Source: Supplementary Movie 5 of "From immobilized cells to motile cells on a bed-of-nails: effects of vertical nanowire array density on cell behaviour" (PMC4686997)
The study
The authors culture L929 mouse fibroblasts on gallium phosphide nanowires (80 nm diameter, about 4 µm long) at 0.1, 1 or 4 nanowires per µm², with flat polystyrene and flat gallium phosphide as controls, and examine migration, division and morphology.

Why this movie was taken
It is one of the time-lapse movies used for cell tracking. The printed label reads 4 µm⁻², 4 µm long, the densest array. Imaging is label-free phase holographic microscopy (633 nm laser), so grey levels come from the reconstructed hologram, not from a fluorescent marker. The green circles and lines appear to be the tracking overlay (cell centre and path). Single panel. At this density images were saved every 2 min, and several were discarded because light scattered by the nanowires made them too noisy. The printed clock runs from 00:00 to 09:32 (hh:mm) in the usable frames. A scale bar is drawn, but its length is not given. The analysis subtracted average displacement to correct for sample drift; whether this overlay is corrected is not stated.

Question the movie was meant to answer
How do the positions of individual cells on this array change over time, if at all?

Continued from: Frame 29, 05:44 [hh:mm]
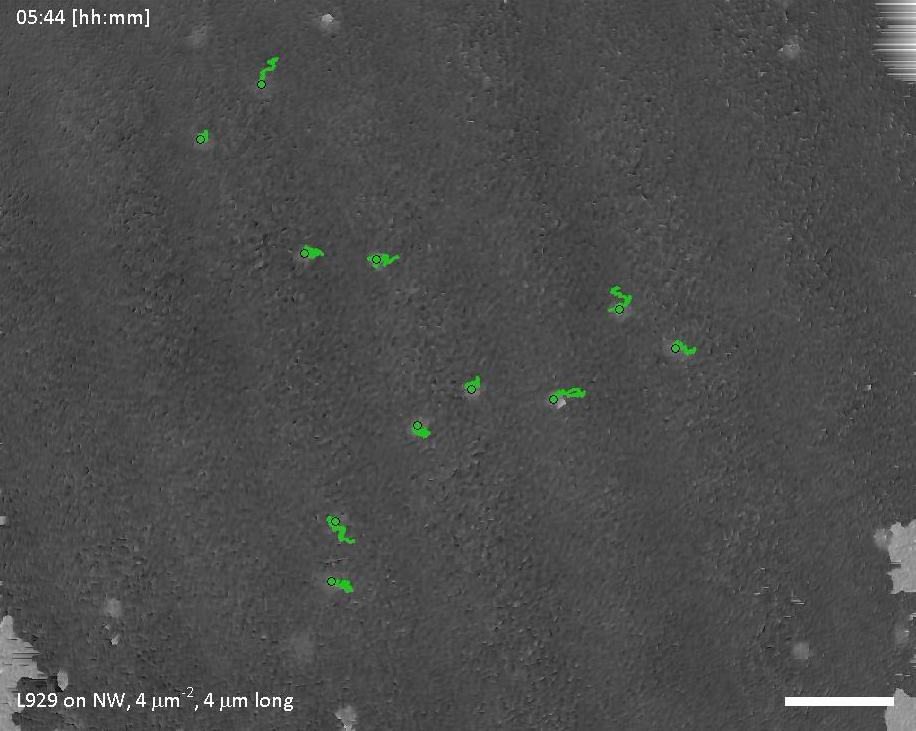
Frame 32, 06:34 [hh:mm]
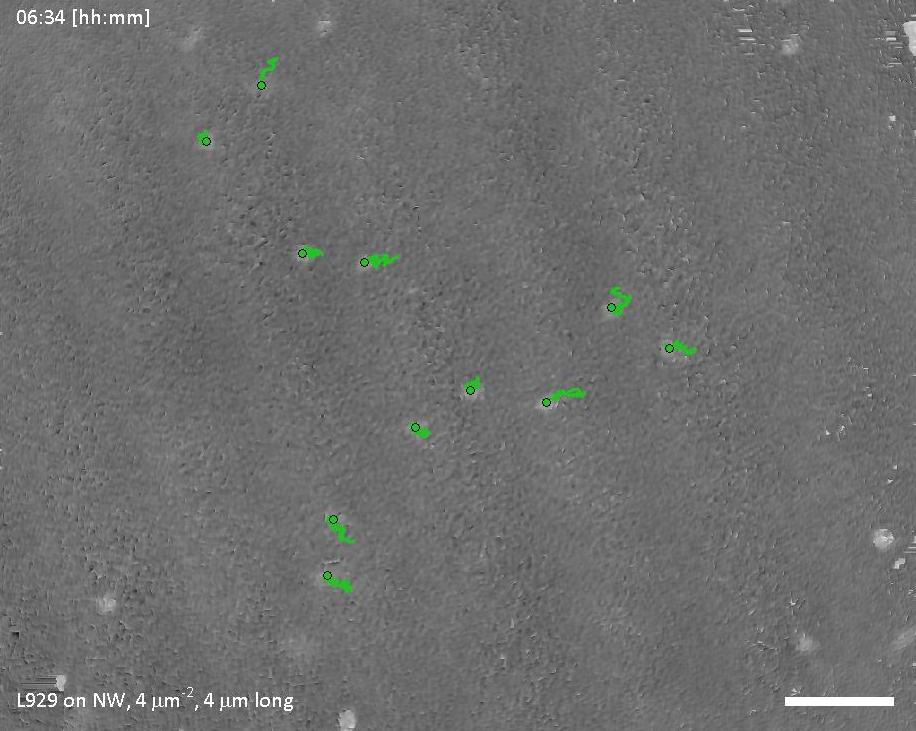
Most fibroblasts stay anchored, but a few gain ground in steps that outlast their recoil. The right cell of the central upper pair moved farthest, a little over one marker width toward its partner relative to the array. It gained nothing by 06:00, stepped by 06:16, then edged on, while the partner wavered and gained no net ground. Their gap shrank by roughly one marker width, so contacts probably failed at the trailing side and this time held ahead.

The lower right cell also crept further left and kept the gain. Its track now ends farther from its start than that of the uppermost cell, which has paused and no longer stands out as the most persistent mover. The bright patch beside the lower right cell is gone and no second body appeared, favouring a phase error over a thicker part.

Both right-hand cells moved left, the lower giving some back, without closing their gap. The nanowire texture itself slid left by only about a sixth of a marker width, too little to produce these moves, although placement error could explain the smallest.

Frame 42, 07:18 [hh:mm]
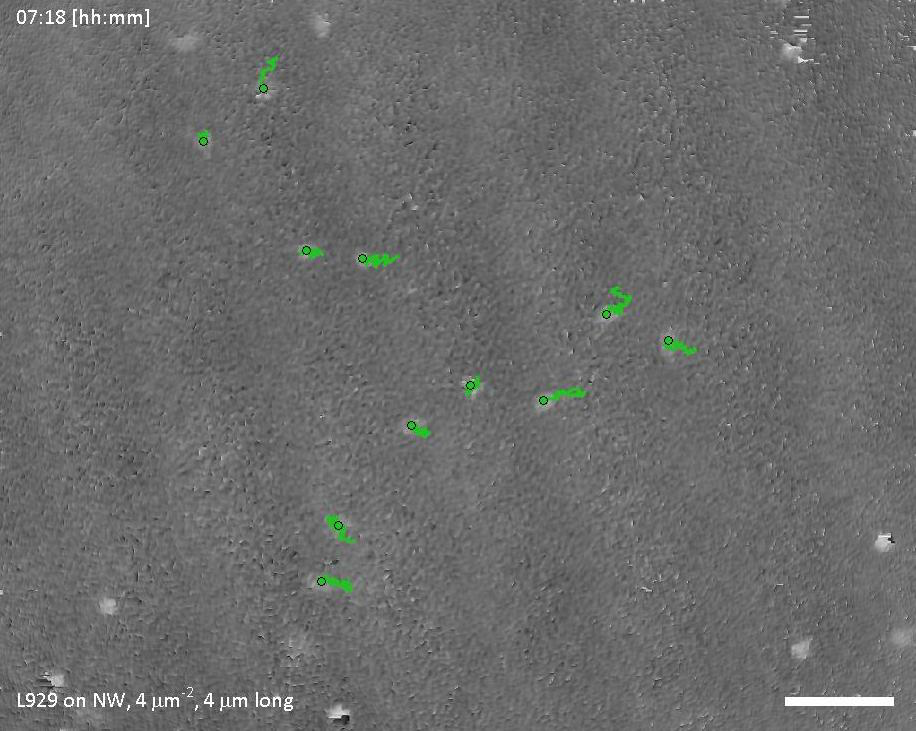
The fibroblasts are still anchored and rocking in place: over 44 minutes no tracked cell gained more than about one marker width. In the lower pair, the upper cell slid back along its own track by 06:46 and stayed there, undoing part of its slow escape, so I no longer read that as steady creep. Its neighbour swung toward its own starting point at 06:56 and returned by 07:06, as if held by contacts that never fully released, though a misplaced centre could look the same.

The right-hand pair moved mainly after 06:46, each cell in its own direction, closing only a small part of their gap. The lower cell's marker now sits at one edge of its pale body, so its step may be partly placement error. The right cell of the central upper pair and the lower right cell kept their earlier gains, consistent with contacts that hold once made. Edge bodies shifted in differing directions, one about as far as any tracked cell, so shared drift explains little. No cell divides.

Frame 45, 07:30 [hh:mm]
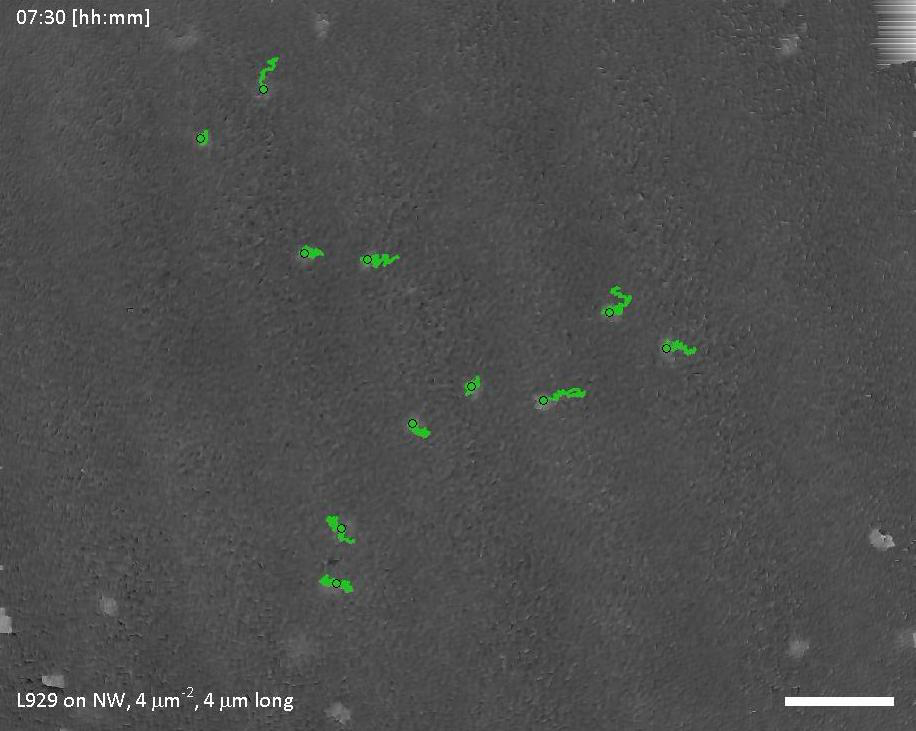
The fibroblasts stay anchored, and only one makes a distinct jump. The lower cell of the lower pair held still until 07:22 and had started back toward its starting point by 07:26. Its centre then shifted about one and a third marker widths the same way within four minutes, for a total of more than one and a half. This repeats the swing it made at 06:56, so the body is probably recoiling between two sets of held tip contacts. Such a fast jump on a faint body could also be a misplaced centre, and only persistence would show real relocation.

The lower cell of the right-hand pair slid back toward the middle of its pale body, which favours placement error for its last step, and the gap within that pair is unchanged. The right cell of the central upper pair gave back part of the gain I said it had kept, widening the gap to its partner. The lower right cell again held its position. Most edge bodies barely shifted, so drift explains little, and no cell divides.

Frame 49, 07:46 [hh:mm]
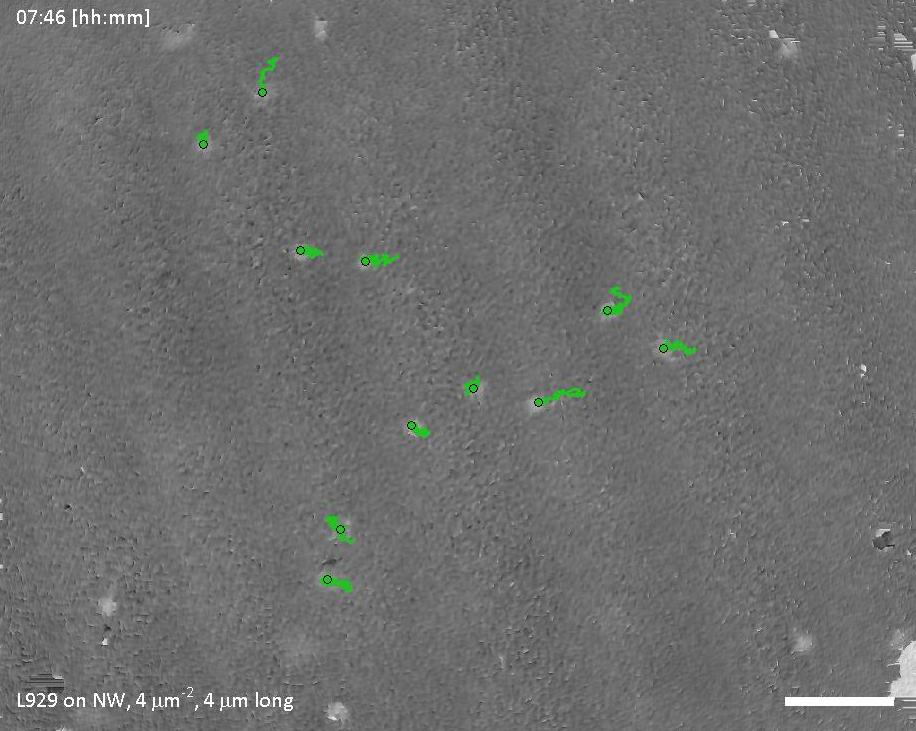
The fibroblasts stay anchored, and most of the jump I singled out at 07:30 did not last. By 07:34 the lower cell of the lower pair had undone about two-thirds of it. It then wavered by no more than about half a marker width between frames, and its pale body now surrounds the marker. Two such swings, each largely undone within minutes, point to a misplaced centre on a faint body, or a brief recoil on contacts that never let go, rather than relocation.

The lower right cell behaved differently: it took another half-marker step left by 07:34 and kept it. This fits contractile pull with tip contacts re-forming ahead, the closest thing here to slow directed migration. The left cell of the central upper pair inched about half a marker width away from its partner. The cell below and left of the uppermost one ended somewhat farther down, but wavered on the way, so its move may be rocking.

Most identifiable edge bodies barely moved, so drift explains little. No cell divides or shows a clear lamella.

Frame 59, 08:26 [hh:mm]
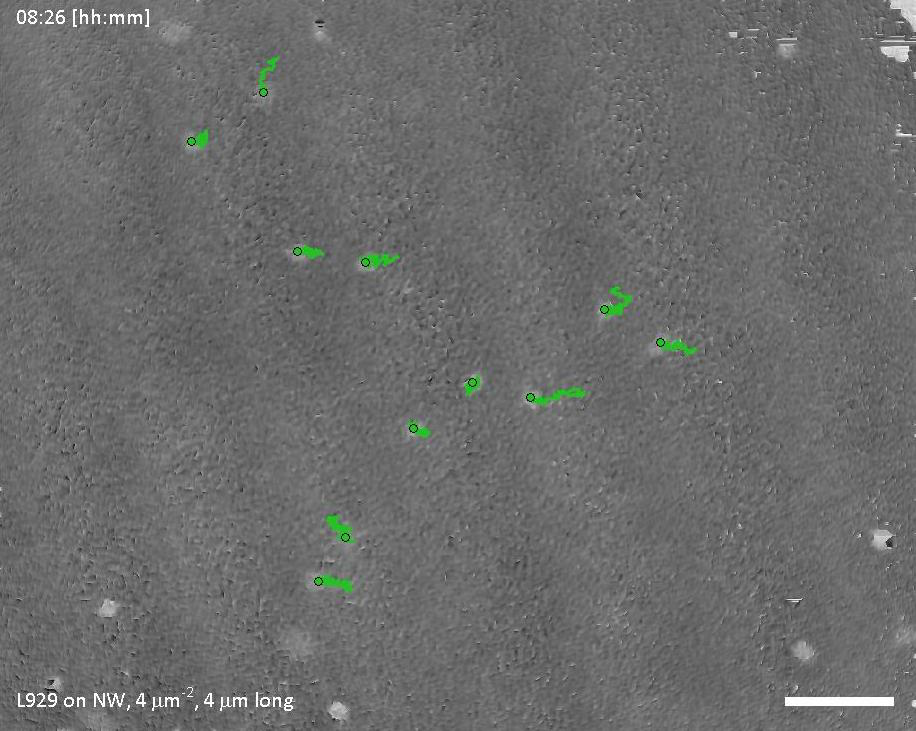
The fibroblasts remain anchored overall, but a cell that had lingered in place now creeps. The cell below and left of the uppermost one moved sideways by a little over one marker width, mostly in small steps spread over the 40 minutes, with only slight slips back. This gradual course is easier to explain by contacts turning over than by one misplaced centre. Relative to the array, which has itself slipped left since the start, the move returns the cell close to its first position, so it gives no net travel.

The lower right cell wavered, then ended further left, by about two-thirds of a marker width once a slight leftward drift of the array is allowed for. Its displacement now spans roughly half the scale bar on screen and about a third relative to the array, still the longest net gain. The lower cell of the lower pair stepped away from its start by 07:54 and largely kept that position, so I was too quick at 07:46 to treat it as only rocking. Its neighbour slid back along its old track after 08:14.

The upper right-hand cell swung out and returned, and the uppermost cell hardly moved. No cell divides or shows a clear lamella.

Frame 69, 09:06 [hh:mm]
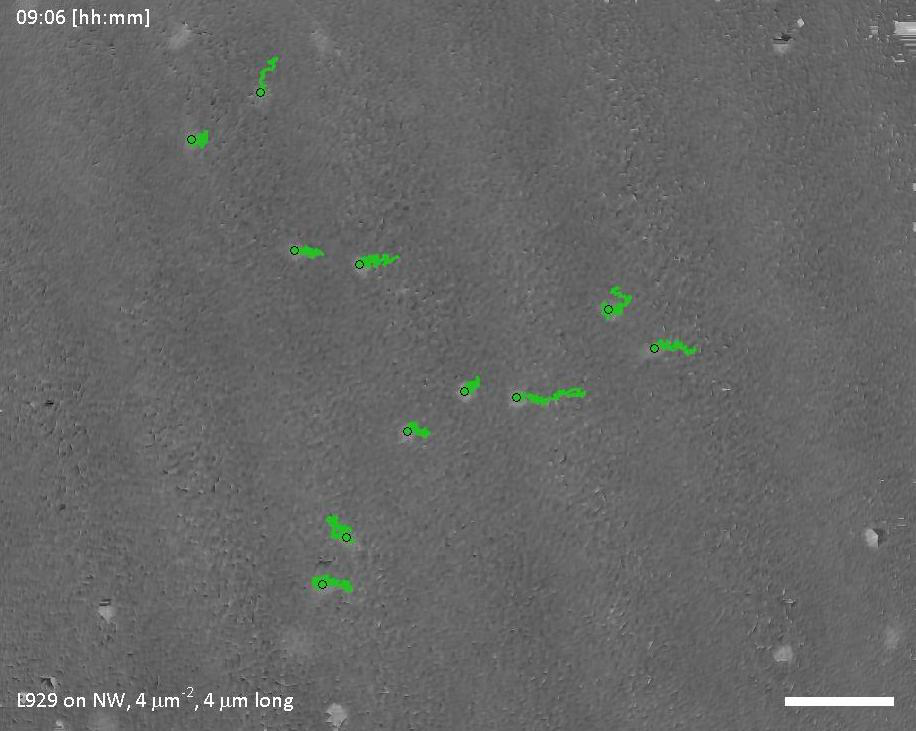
The lower right fibroblast gains more ground while most of the others stay anchored. It slipped back by 08:30, recovered by 08:38, stepped left by 08:46, paused, and stepped again by 09:06. Its marker travelled about one and a half marker widths, but the nanowire texture slid the same way by about four-tenths of one, so a little over one marker width belongs to the cell. Its net displacement is roughly three-fifths of the scale bar on screen and a little over two-fifths relative to the array. This stepping suits contraction pulling on contacts that release and re-form. The upper right-hand cell ended nearly one marker width the opposite way, so both moves go beyond the shared drift.

The central cell nearest the lower right cell, until now mostly rocking, moved diagonally by a little over one marker width after 08:38. Both cells of the lower pair swung left by 08:46, and by 09:06 had returned past where they began. The phase disturbance between them stays fixed to the array, so it looks like a blemish of the substrate rather than a cell process. Misplaced centres on these pale bodies are as likely as recoil. No division or clear lamella is visible.

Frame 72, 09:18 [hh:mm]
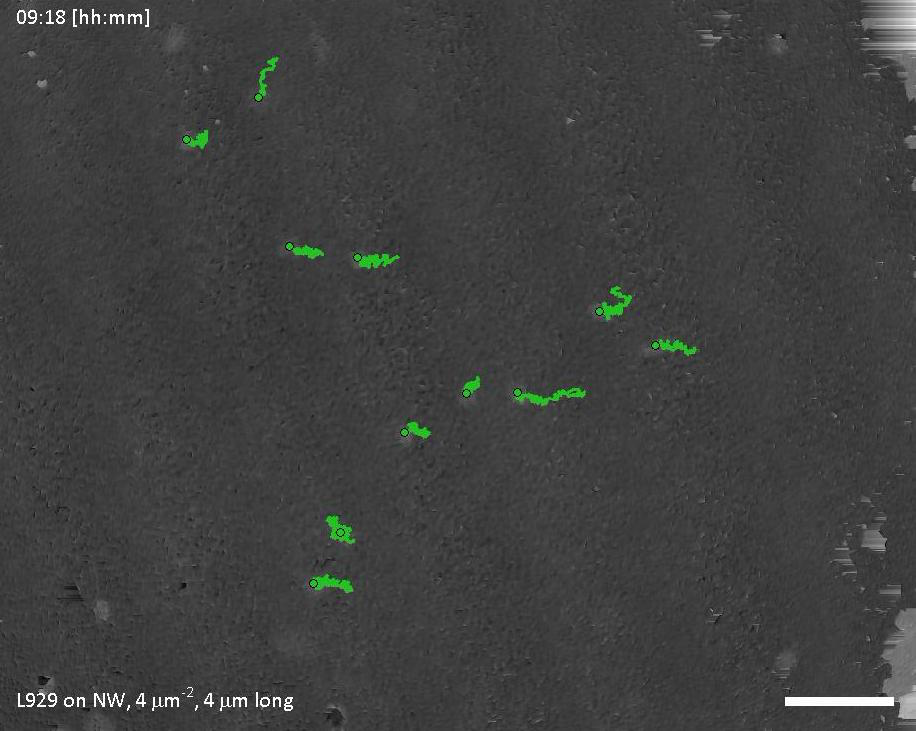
The fibroblasts remain anchored over these 12 minutes, with no tracked cell shifting as much as one marker width once the array's own movement is allowed for. Both cells of the lower pair again moved left, mostly after 09:10, but the array slid left by about a quarter of a marker width, which supplies part of this. The lower one is back at the far end of its track on screen, yet stops about half a marker width short of it relative to the array. The blemish between them has stayed in place on the array. The repeated swings fit contraction rocking the bodies on held tip contacts, although misplaced centres remain possible.

The upper right-hand cell moved left by a similar amount, largely in the last step, while its neighbour barely moved. The right cell of the central upper pair slid sideways off its track by less than a marker width. The uppermost cell resumed its slow downward creep, as if it can still exchange a few contacts after long pauses. The lower right cell held its place on screen, so relative to the array it wavered and gave back a little of its leftward gain.

Stronger reconstruction noise at the right edge hides bodies there, but no tracked cell divides or shows a clear lamella.

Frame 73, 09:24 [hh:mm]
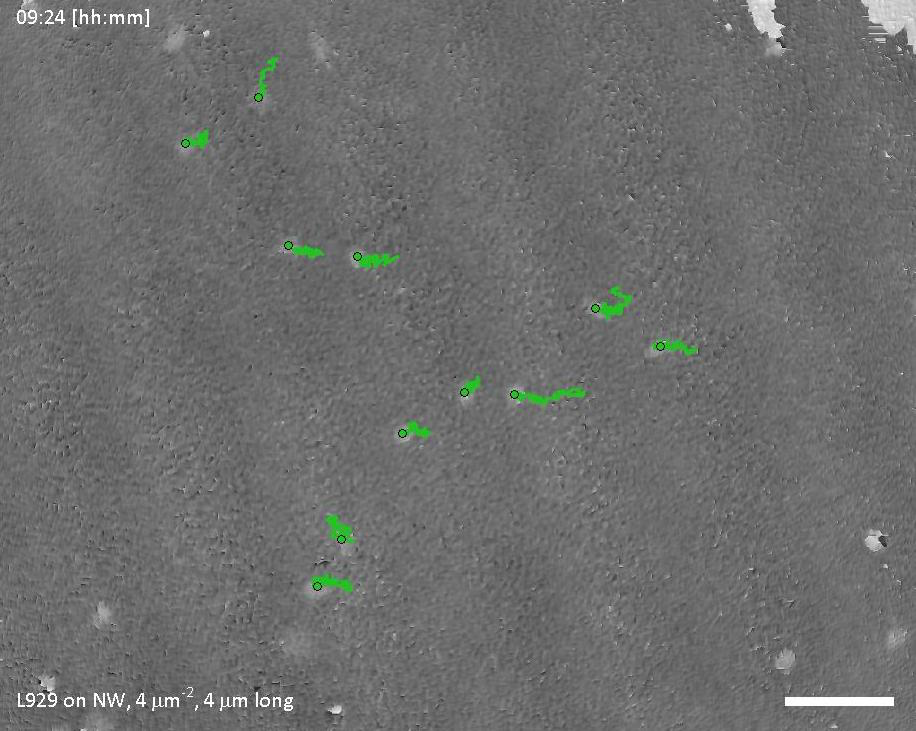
The fibroblasts stay anchored through these six minutes, and no tracked cell moves a full marker width. The upper cell of the lower pair shifted farthest, toward its neighbour, while that neighbour gave back about half a marker width of the ground it had just regained. The far end of its track is therefore not yet a held position, which fits a body rocking on retained tip contacts.

The right-hand pair moved apart by roughly one marker width. The upper cell kept its last leftward step and added to it, as if new contacts held, but the lower cell's marker now sits at the edge of its pale body, so its half of the separation may be placement error.

The lower right cell edged slightly left again, restoring most of what it had given back rather than extending its gain, while the uppermost cell paused again. The array barely moved, so drift is a poor explanation for these opposing moves. Bodies previously hidden by noise near the right edge are visible again as compact shapes. No tracked cell divides or shows a clear lamella.

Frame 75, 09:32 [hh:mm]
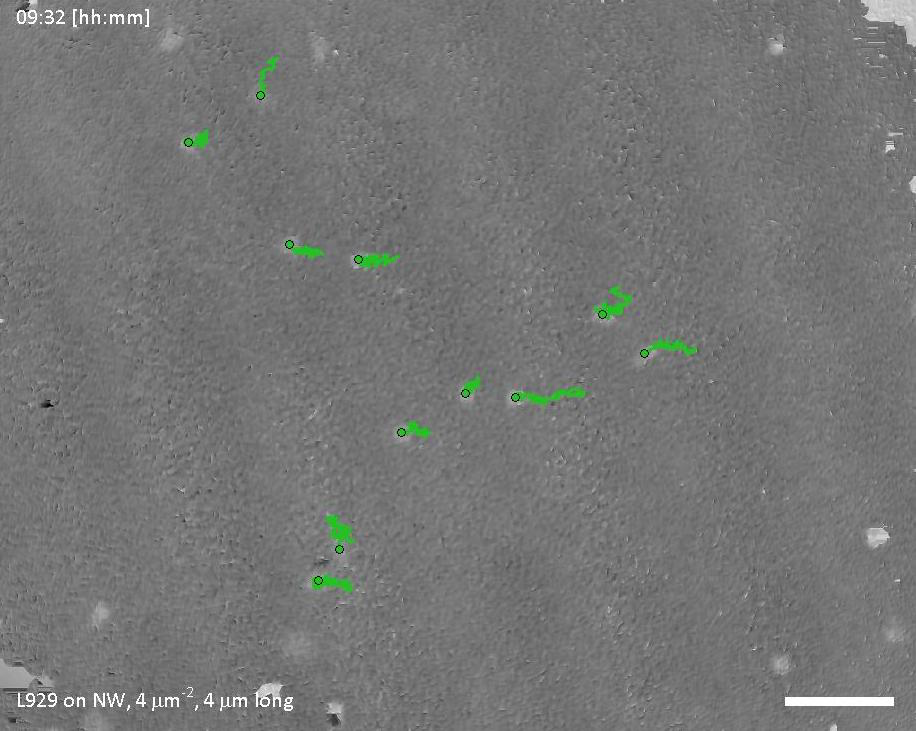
The fibroblasts end the movie still anchored, with nearly all their positions held over these eight minutes. The lower cell of the right-hand pair moved farthest, almost two marker widths left in two steps. Its centre began at the edge of its pale body, so the first step may be placement correcting itself, while the second may be real contraction. Its neighbour gave back the leftward gain I thought was held. The lower pair closed more than a quarter of its gap, but the upper cell's marker mostly caught up with a pale body already lying there.

The complete tracks show how much the array itself has moved: all eleven cells finish left of their starts, and the nanowire texture has slipped the same way by about a fifth of the scale bar. Against the array, six cells end to the left and five to the right. The lower right cell's path still exceeds the others, but its net displacement falls from under two-thirds of the scale bar to about two-fifths after 9.5 hours. The uppermost cell comes second, at a little under a third and mostly downward, a direction the drift hardly shares. Probably many tip contacts resist release, giving local rocking and little sustained crawling, though low contractility or poor health could do the same. No tracked cell visibly divided.

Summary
L929 fibroblasts sit on wires far closer together than a cell is wide, so each probably holds many small tip contacts. Actomyosin contraction can then rock the body, but net travel requires some contacts to release and others to form. That mechanism is inferred, because no contacts are visible.

From 00:00 the eleven tracked cells stay compact, without clear lamellae. Their pale bodies widen by about a quarter over the first five hours and then stop, which probably reflects slight spreading. A shared shift dominates at 00:32. After 01:22, differing headings reveal local motion, much of it later undone. The lower pair separates until about 05:28, then returns to about its starting spacing. The lower right cell steps left repeatedly and keeps most of its gains.

All eleven cells finish left of their starts on screen, but so does the array: its fixed texture slides left by about a fifth of the scale bar, so the overlay is not drift-corrected. Relative to the array, the lower right cell travels about two-fifths of the scale bar, the uppermost cell a little under a third, and the others about a quarter or less. No tracked cell visibly divides by 09:32.

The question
Positions change slowly and modestly: most cells jitter around slowly shifting positions and none crawls freely. With drift removed, five cells end right of their starts and six left, and the typical cell ends about one-sixth of the scale bar away after 9.5 hours.

Distances between cells are insensitive to drift. The gap between the lower right cell and the central cell to its left shrinks through 03:22, 05:28 and 07:46 to under half its original size by 09:32, so real relative movement occurs. The central upper pair's gap ends little changed. Speeds in micrometres need the scale length, and marker errors obscure small steps.

The companion movies allow a rough comparison at about 9.5 hours, assuming all scale bars mark the same length. After subtracting shared motion, typical net displacement is about one-third of the scale bar on flat gallium phosphide, but only about one-sixth on polystyrene, against about one-fifth here by the same method. Low net travel is therefore not unique to this array. One field per surface cannot show that the wires cause it, although earlier work found L929 motility reduced on similar wires at lower density [PMC4282547].

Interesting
1. Motility differs between cells sharing one array. The lower right cell ratchets along while the central cell beside it mostly rocks. This could reflect differing contact numbers, contractility or local wire defects. I am fairly sure of the difference, which survives drift removal, but not of its cause. Drift-corrected tracking with paxillin and actin reporters, then electron microscopy of the same sites, would test it.

2. No tracked cell divides in 9.5 hours, whereas in the polystyrene movie two of nine tracked cells have each become two by 06:40. This could mean slowed cycling, poor health, selection of cells or chance. Earlier work reports slower proliferation and failed divisions of L929 cells on wires [PMC4282547]. The file continues past this window, and from about 15:00 the upper right-hand cell becomes two bodies, probably a division, so at least one cell stays able to cycle. I am moderately confident in the absence and unsure of its meaning. A cell-cycle reporter, viability dye and more fields would separate these.

3. The lower pair separates and then returns, suggesting recoil on retained contacts or a tether between the cells. Confidence is low: the disturbance between them is present from the first frame and stays fixed to the array, so it looks like a substrate blemish rather than a tether, and marker errors add noise. Membrane labelling, followed by myosin inhibition or laser cutting of any connection, would test this.

